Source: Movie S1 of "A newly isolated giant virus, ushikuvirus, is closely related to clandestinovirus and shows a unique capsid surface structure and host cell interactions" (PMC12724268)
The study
The authors isolated a large DNA virus from a freshwater pond in Japan by growing it in the single-celled amoeba Vermamoeba vermiformis. They describe its genome and particle, and follow what happens to the host cells during infection.

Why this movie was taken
It follows living infected cells late in infection, to accompany electron microscopy and virus titre measurements that ask how new virus leaves the host. The amoebae were infected at a multiplicity of infection of 10 (about ten infectious units per cell). The movie covers 58 to 62 hours after infection, with one image every 15 s, played at 15 frames per second; only about half of the file's frames are distinct. It is a single greyscale transmitted-light view with no fluorescent marker, so nothing labels the virus. There is no printed clock or scale bar. A companion movie shows uninfected cells. The file carries no label; it was identified from its file name and caption.

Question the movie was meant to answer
How do infected amoebae look, move and change over these four hours?

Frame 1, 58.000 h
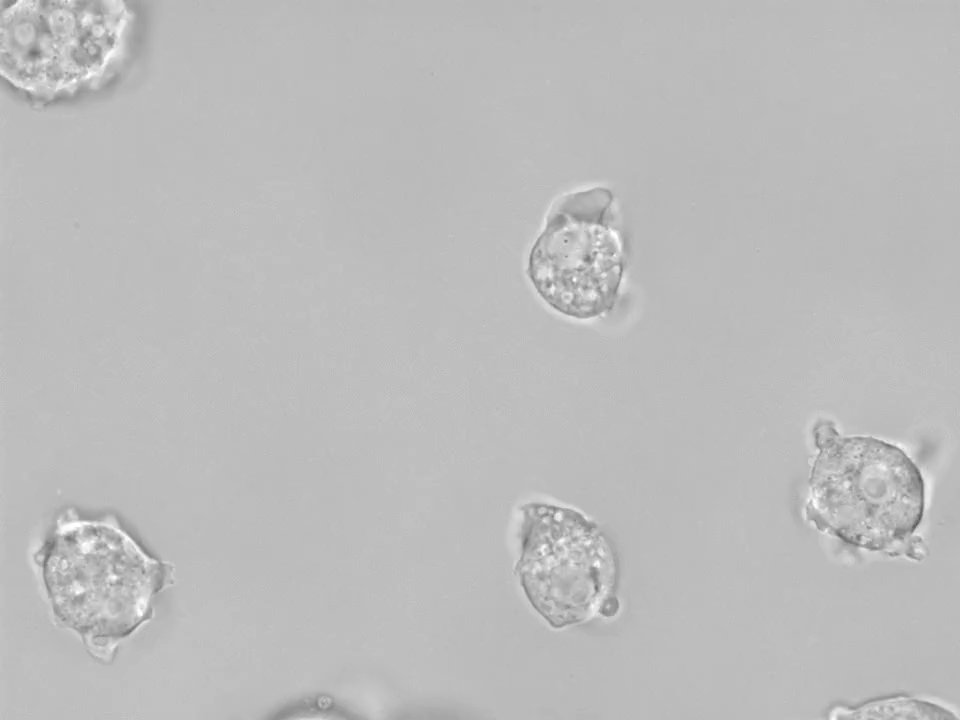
The system is *Vermamoeba vermiformis*, an amoeba known for crawling as a slender, worm-like cell: actin assembly and cortical contraction drive cytoplasm into a clear leading pseudopod, while a contractile vacuole expels excess water. A giant virus turns such a cell into a factory, diverting its nucleotides, ribosomes and membranes into new particles. Those particles can leave by bursting the host, as many giant viruses do, or by exocytosis from a cell that stays intact, as reported for clandestinovirus, which rounds up this same host without lysing it (PMC8383183). Watching whether these cells rupture, shed material or keep moving bears on that choice.

At 58 h the amoebae are still whole, with continuous margins and contents held inside, so these cells have not lysed despite the heavy viral dose. They are rounded or ovoid, and several bear short, blunt projections in different directions. Uninfected cells in the companion movie are also full of vacuoles and put out several projections at once, but most are more elongated and irregular, so rounding is the clearer difference here. One cell retains a broad, organelle-free cap, either a hyaline pseudopod or a large bleb. The cell at the right contains a round body within a clear ring, probably the nucleus with its nucleolus, though a vacuole is possible. Virions cannot be identified here, and a still frame cannot show which projections are active.

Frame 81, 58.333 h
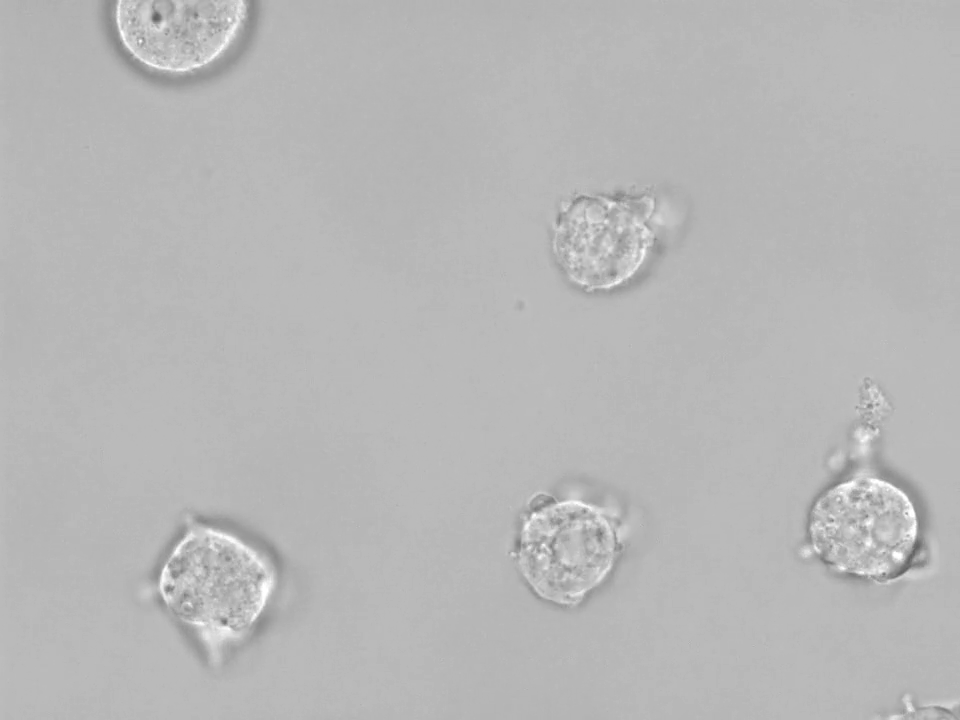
The infected amoebae still have working, ATP-consuming cortices, but the forces do not add up to sustained crawling. Blunt projections come and go within minutes on different sides. The upper cell loses its clear cap, forms another and then loses that too, so the cap was a transient bleb or pseudopod rather than a stable front. The lower middle cell briefly stretches out, then rounds up again. The lower left cell shifts by roughly one body width, by weak crawling or drift. Uninfected cells also swap projections around their rim, so this restlessness is not itself a sign of infection; rounding is a better candidate, since a related virus makes this host round up and detach (PMC8383183). The upper left cell becomes smooth and nearly spherical, and the right-hand cell trades the knobs and corners it had at 58 h for a nearly round outline.

The right-hand cell trails granular material on a stalk, visible early and again now; it probably only left the focal plane in between. This could be expelled cytoplasm or vesicles, perhaps with virions, or debris stuck to a retraction strand. The cell behind it keeps its margin and full contents, so this is not lysis.

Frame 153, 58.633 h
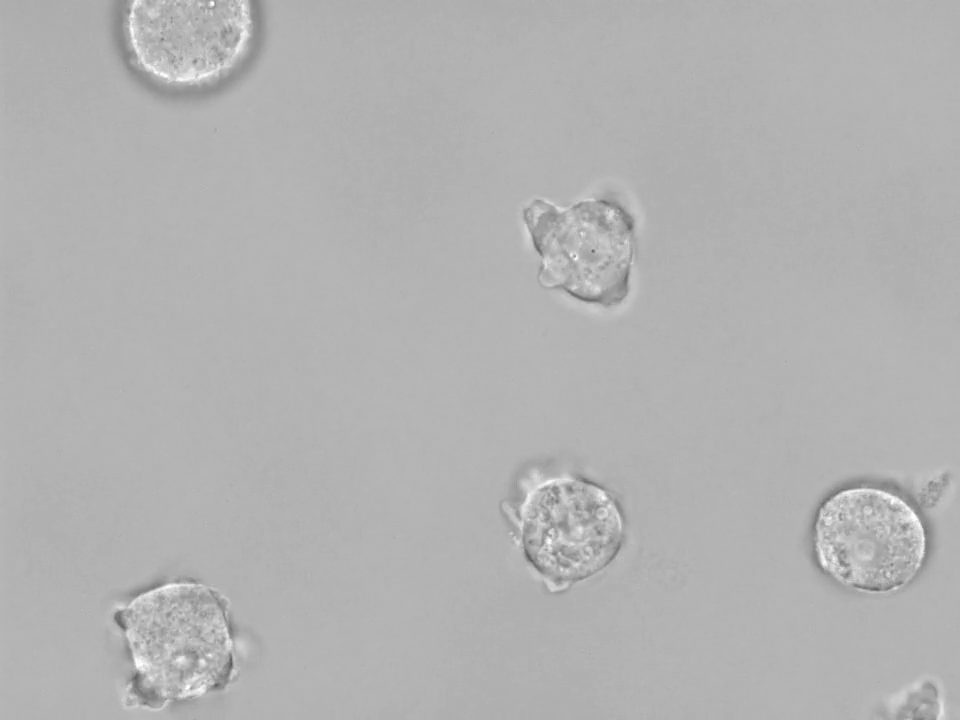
The infected cells can still switch their cortex between quiet and active, so rounding up here does not mean a cell is dying. The upper cell withdraws its projections and stays nearly spherical for about ten minutes, then pushes out several blunt lobes within three minutes. Because they point in different directions, its actomyosin probably still generates force but has no stable front. The lower left cell behaves in the same way: it keeps swapping projections and shifts by less than one body width, partly perhaps by drift.

The right-hand cell does the opposite and goes quiet. It is smooth and round for most of this interval, while its granular material reappears beside it, closer and on a different flank. For several minutes before the end the material comes into focus reaching down to the cell surface; the link is not visible in the last frame. Staying near the cell and touching it fits attachment, with a flexible strand that has swung or shortened. Whether it contains virions cannot be told. The fully visible cells keep intact margins and dense contents, so none has lysed.

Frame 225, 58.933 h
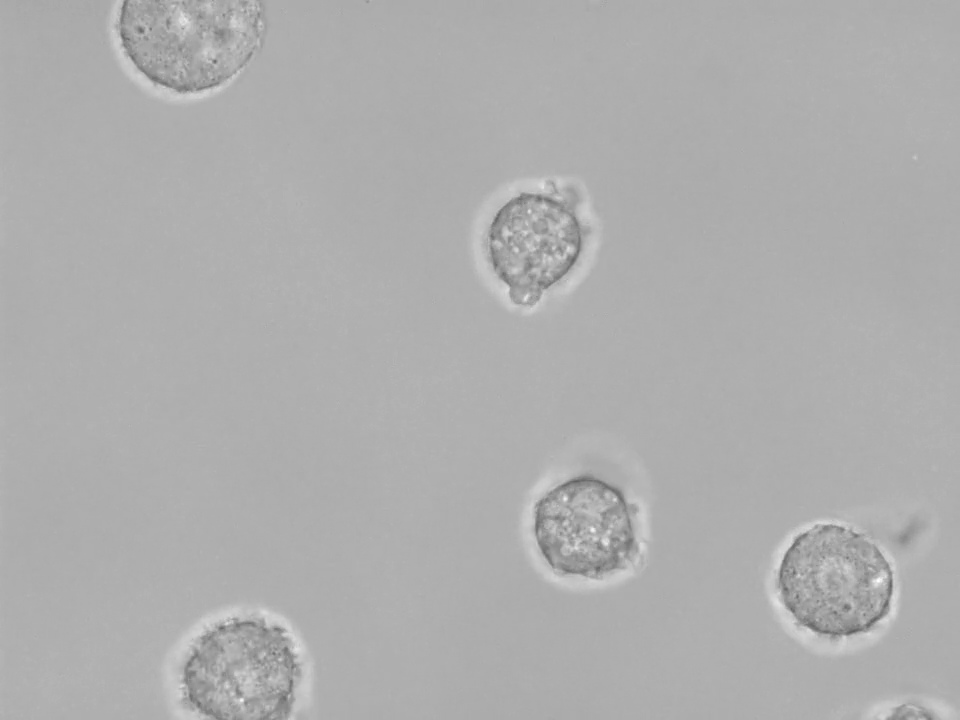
The infected amoebae are still producing short-lived surface protrusions rather than a lasting leading edge, so most cortices remain active after almost an hour. The upper cell replaces its broad lobes with a brief tapered spike, then small, bud-like blebs at changing sites, and ends rounder, with vesicle-like bodies against its margin. Local weakening of the membrane-cortex attachment, with pressure filling each bleb, would explain this; whether any bleb pinches off is not visible. The lower middle and lower left cells also swap small projections, the latter ending with a finely ruffled rim, partly accentuated by a focus change.

The right-hand cell stays smooth and round, and its cytoplasm, vacuolated at 58 h, is now evenly fine-grained, as if its vacuoles had emptied, fused or dispersed. Infection may reorganise the cytoplasm this way, but one cell cannot show it. It shifts while its granular material keeps nearly the same place beside it. Neighbours move in other directions, so a tether looks likelier than free drift. Its ringed inner body persists, favouring a nucleus over a contractile vacuole, which should empty periodically, though a viral factory is possible. No visible cell bursts, but unseen virion release is not excluded.

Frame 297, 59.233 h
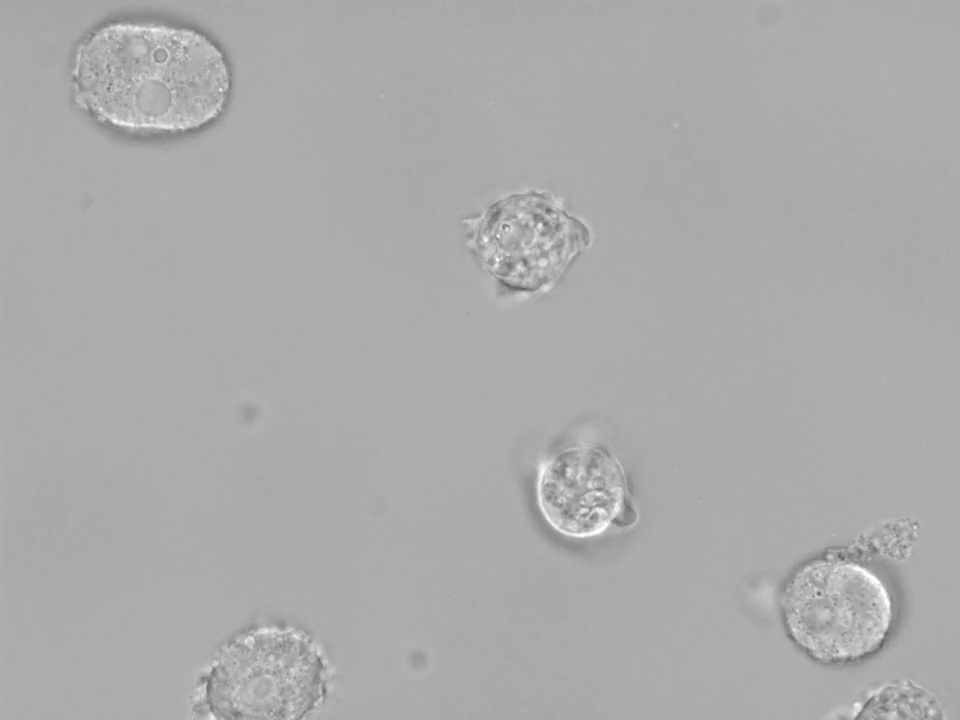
The infected amoebae can still change shape within minutes. The upper left cell, round for most of this interval, becomes oblong in its last three minutes or so, with small projections at one end. Renewed cortical contraction or the start of a crawling axis could explain this, but so far it has gained no clear leading pseudopod. The large clear sphere inside it is probably a vacuole.

The upper and lower middle cells keep blebbing. The latter raises small, round-headed, sometimes stalked blebs at new sites, then a clear cap, while its vacuoles look coarser, partly because focus has shifted. No bleb is seen to detach.

The right-hand cell's material now resolves as a frond of fine granules touching its surface, and a second tuft appears briefly on the opposite flank. This strengthens the case for attachment and fits shed vesicles or membrane, or adherent debris; virions cannot be identified. Its ringed body changes position, so the cell rotates or its contents move. Its margin stays intact, without lysis.

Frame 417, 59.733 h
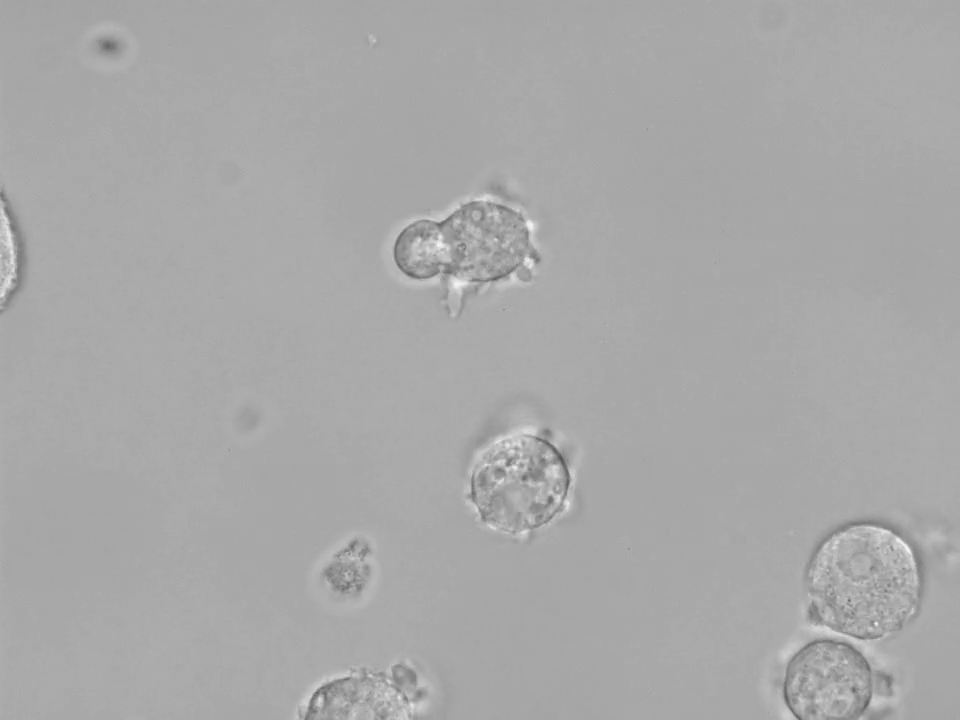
The infected amoebae still generate strong pressure and contraction, now including large bulges. The upper middle cell raises clear blebs at both ends, then within about 30 seconds pushes out a smooth sphere more than half its width, joined by a constricted neck and with granular cytoplasm entering its base. Filling this fast fits a giant bleb driven by pressure through a weakened cortex; a pinched-off fragment or division is less likely, and separation is not seen. The lowest right-hand cell also forms a large clear bulge that is gone minutes later, so such bulges can be reversible.

The upper left cell stays elongated, turns and moves almost out of view over half an hour. Weak crawling is plausible because neighbours do not share its path, but without a clear leading pseudopod, drift remains possible. The right-hand cell is out of the focal plane from about 59.35 to 59.65 h and returns round and intact, so it is held only loosely on the substrate.

A small granular body, about half a cell across, enters the field, tumbles past the lower left cell and then barely moves. It has a smooth rim and a granular tuft at one pole that resembles the right-hand cell's frond. A cell fragment or small dead cell would fit, but its origin and any virion content are unknown. No cell lyses in view.

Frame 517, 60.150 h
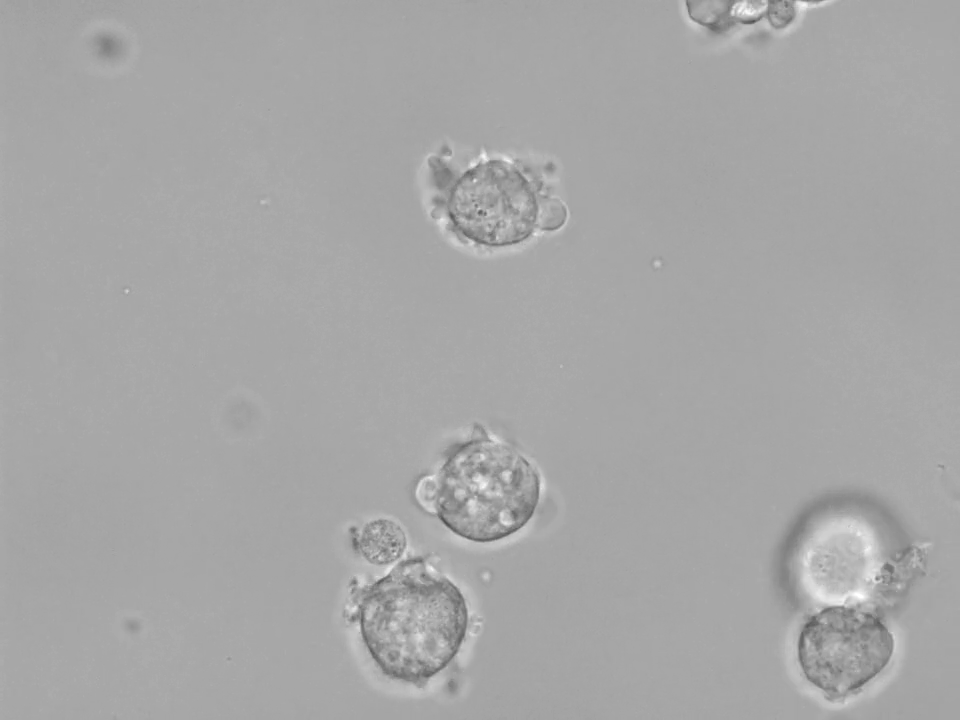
The upper cell takes back its giant bleb within a minute, so this was a reversible bulge rather than division. The sphere first broadens into a taper continuous with the body, then the outline closes up; no fragment lies free nearby, and the body is no smaller. The cell then sends out knobbly arms on opposite sides, trades them for a fringe of fine projections, and rounds up with small blebs. The cortex evidently still reseals under the membrane and contracts, but opposing protrusions yield no net travel.

Another amoeba passes through the upper right of the field from about 60.02 h. Unlike its round neighbours it is angular, with large vacuoles and ragged projections, and it moves more than a body width in some eight minutes before leaving. So not every cell in this culture has rounded and stalled; whether this one is infected to the same degree is unknown.

The right-hand cell goes in and out of the focal plane after about 60.05 h, partly overlapping its neighbour; its margin is continuous whenever it refocuses, so this is not lysis. Poor substrate adhesion would allow it. Its granular frond stays with it, further supporting attachment. The small granular body refocuses near the lower left cell, still compact, sharp-rimmed and tufted.

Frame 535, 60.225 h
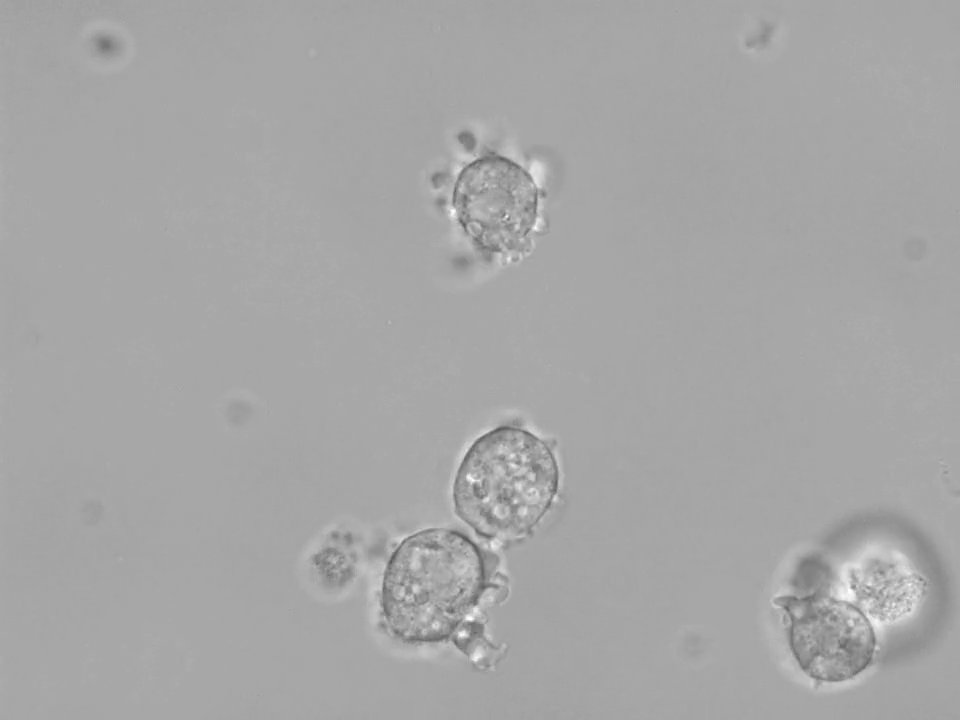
The lower left amoeba now turns a bleb into a short step. Its cortex gives way on the side facing the lower middle cell, and within about 30 seconds a smooth bulge about half its width appears, then fills with cytoplasm. Within another minute the bulge and body have merged into one oval touching that neighbour. The cell ends shifted by a fraction of its width; knobbly lobes that were already on one flank before the step now lie behind it, like a rear being left or pulled in. Pressure-driven flow with rear contraction probably explains this, though sustained crawling is not seen.

The lowest right-hand cell also raises a large clear bulge, no longer recognisable half a minute later. Its bright neighbour briefly refocuses with a continuous margin, full granular contents and the frond still attached, confirming that its brightening was defocus, not lysis.

The small granular body blurs, but it keeps its compact shape and the tuft of tiny round bodies it already carried at one pole. Defocus as it turns explains this better than fragmentation, and nothing here shows released virions.

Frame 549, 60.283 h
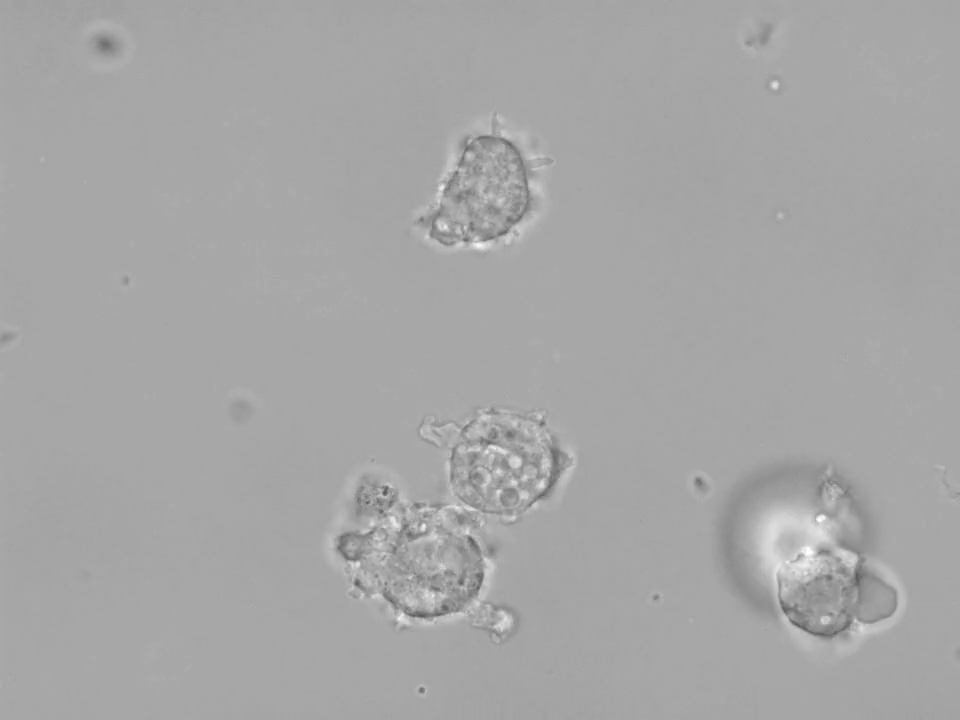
The infected amoebae still redirect their cortical activity within a minute. The lowest right-hand cell retracts an elongated lobe and rounds up, then within about 30 seconds forms a smooth, granule-free bulge about half its width. Fluid cytosol probably fills it before organelles can follow, as in a hyaline bleb.

The lower left cell does not build its step into crawling. It trades its oval outline for knobbly lobes, mostly on the flank away from its first bulge, so its front was transient. The small granular body first touches this cell by its tuft, at about 60.24 h, and now lies among the lobes, still compact; whether the cell drew it in or it drifted is unclear.

The upper cell changes from round to wedge-shaped, with two thin, finger-like projections near one end, perhaps actin-supported or retraction fibres. The defocused right-hand cell shifts around its neighbour while staying close, suggesting they adhere, and granular material persists beside it. No lysis is visible.

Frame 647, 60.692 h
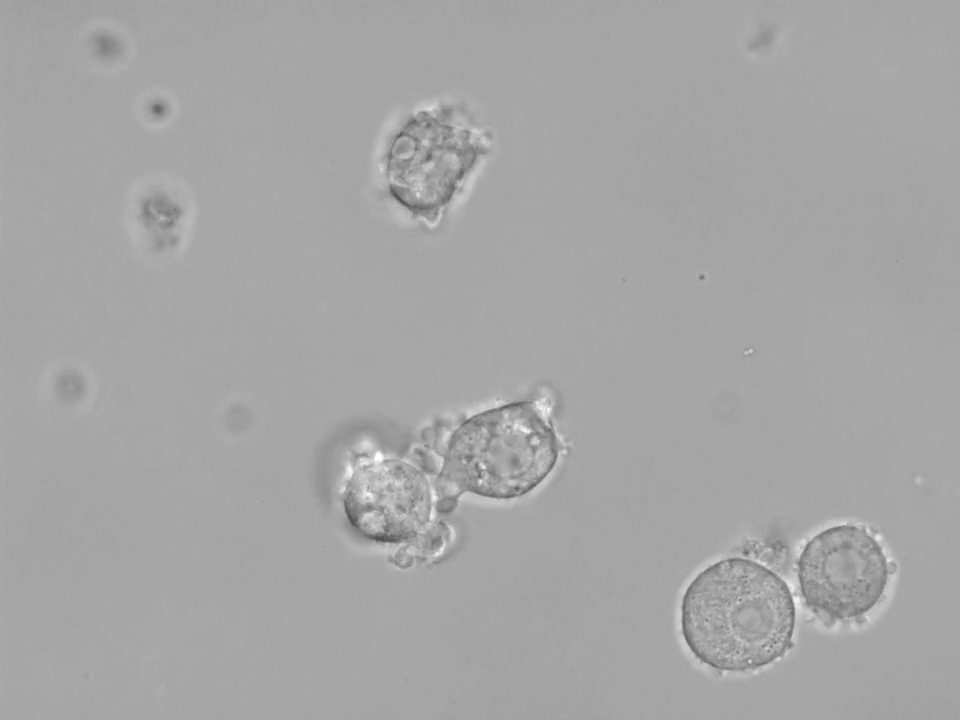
The right-hand amoeba returns to focus with an intact margin and stays rounded for about 20 minutes, as it has been since the first half hour of the movie. Its membrane and turgor are preserved, while it makes almost none of the shape changes still seen in its neighbours. It is the largest cell in view but has not swollen: its width matches that at 58 h. What has changed is its interior, now evenly filled with fine granules and almost free of large vacuoles. Late infection could reorganise the cytoplasm this way; virions are too small to identify. Its ringed body, with a rounder core, fits a nucleus with nucleolus, and the frond remains attached.

The lowest right-hand cell loses its clear bulge, stretches into a granule-filled oblong for only about a minute near 60.52 h, then rounds up with small peripheral blebs. The lower middle and lower left cells touch and part repeatedly; the former ends with a tapered arm reaching the latter, perhaps through adhesion.

The small granular body leaves the lower left cell, turning as it goes, and travels about three body widths in some ten minutes before it stops, so drift is likelier than capture. No cell lyses in view.

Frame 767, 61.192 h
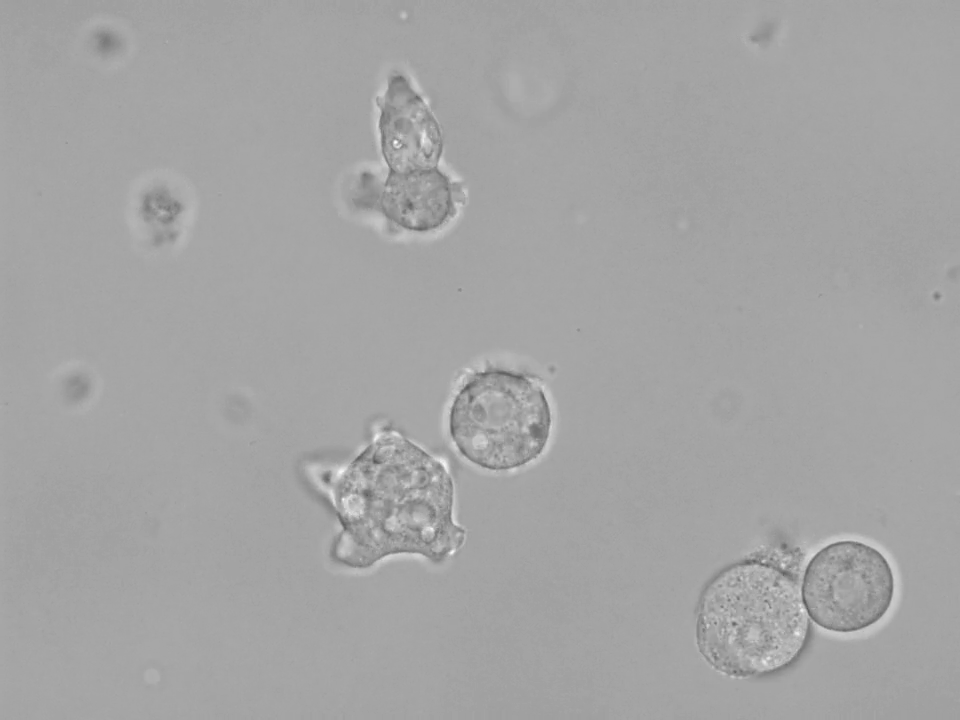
The infected amoebae now differ in how much cortical force they show. The lower left cell sheds its crowded blebs over about 20 minutes, then becomes polygonal, with a concave edge between blunt corners. Such an edge suggests a cortex under tension between adhesion points, so this cell has probably regained some grip and flattened, which would also make its vacuoles clearer. It still has no single front.

The upper cell stretches into a long tapering lobe near 60.72 h, takes it back within two minutes, then stays roundish with fine projections until about 61.15 h. A clear bleb then rises, and within two minutes granules and vacuoles have streamed through its neck, leaving a lobe as large as the shrunken body. Cytoplasm forced through a contracted cortical ring could explain this, as with its earlier reversible giant bleb; division is possible, but separation is not seen.

The lower middle cell parts from its neighbour, touches it again and ends rounded, with fewer vacuoles and its ringed body plainer. The smaller right-hand cell loses its peripheral blebs and stays a smooth sphere for about 20 minutes, resembling its larger, frond-bearing neighbour, which raises only a broad, low bulge. Quiescence may be spreading, though earlier cells reactivated after rounding. No cell lyses in view.

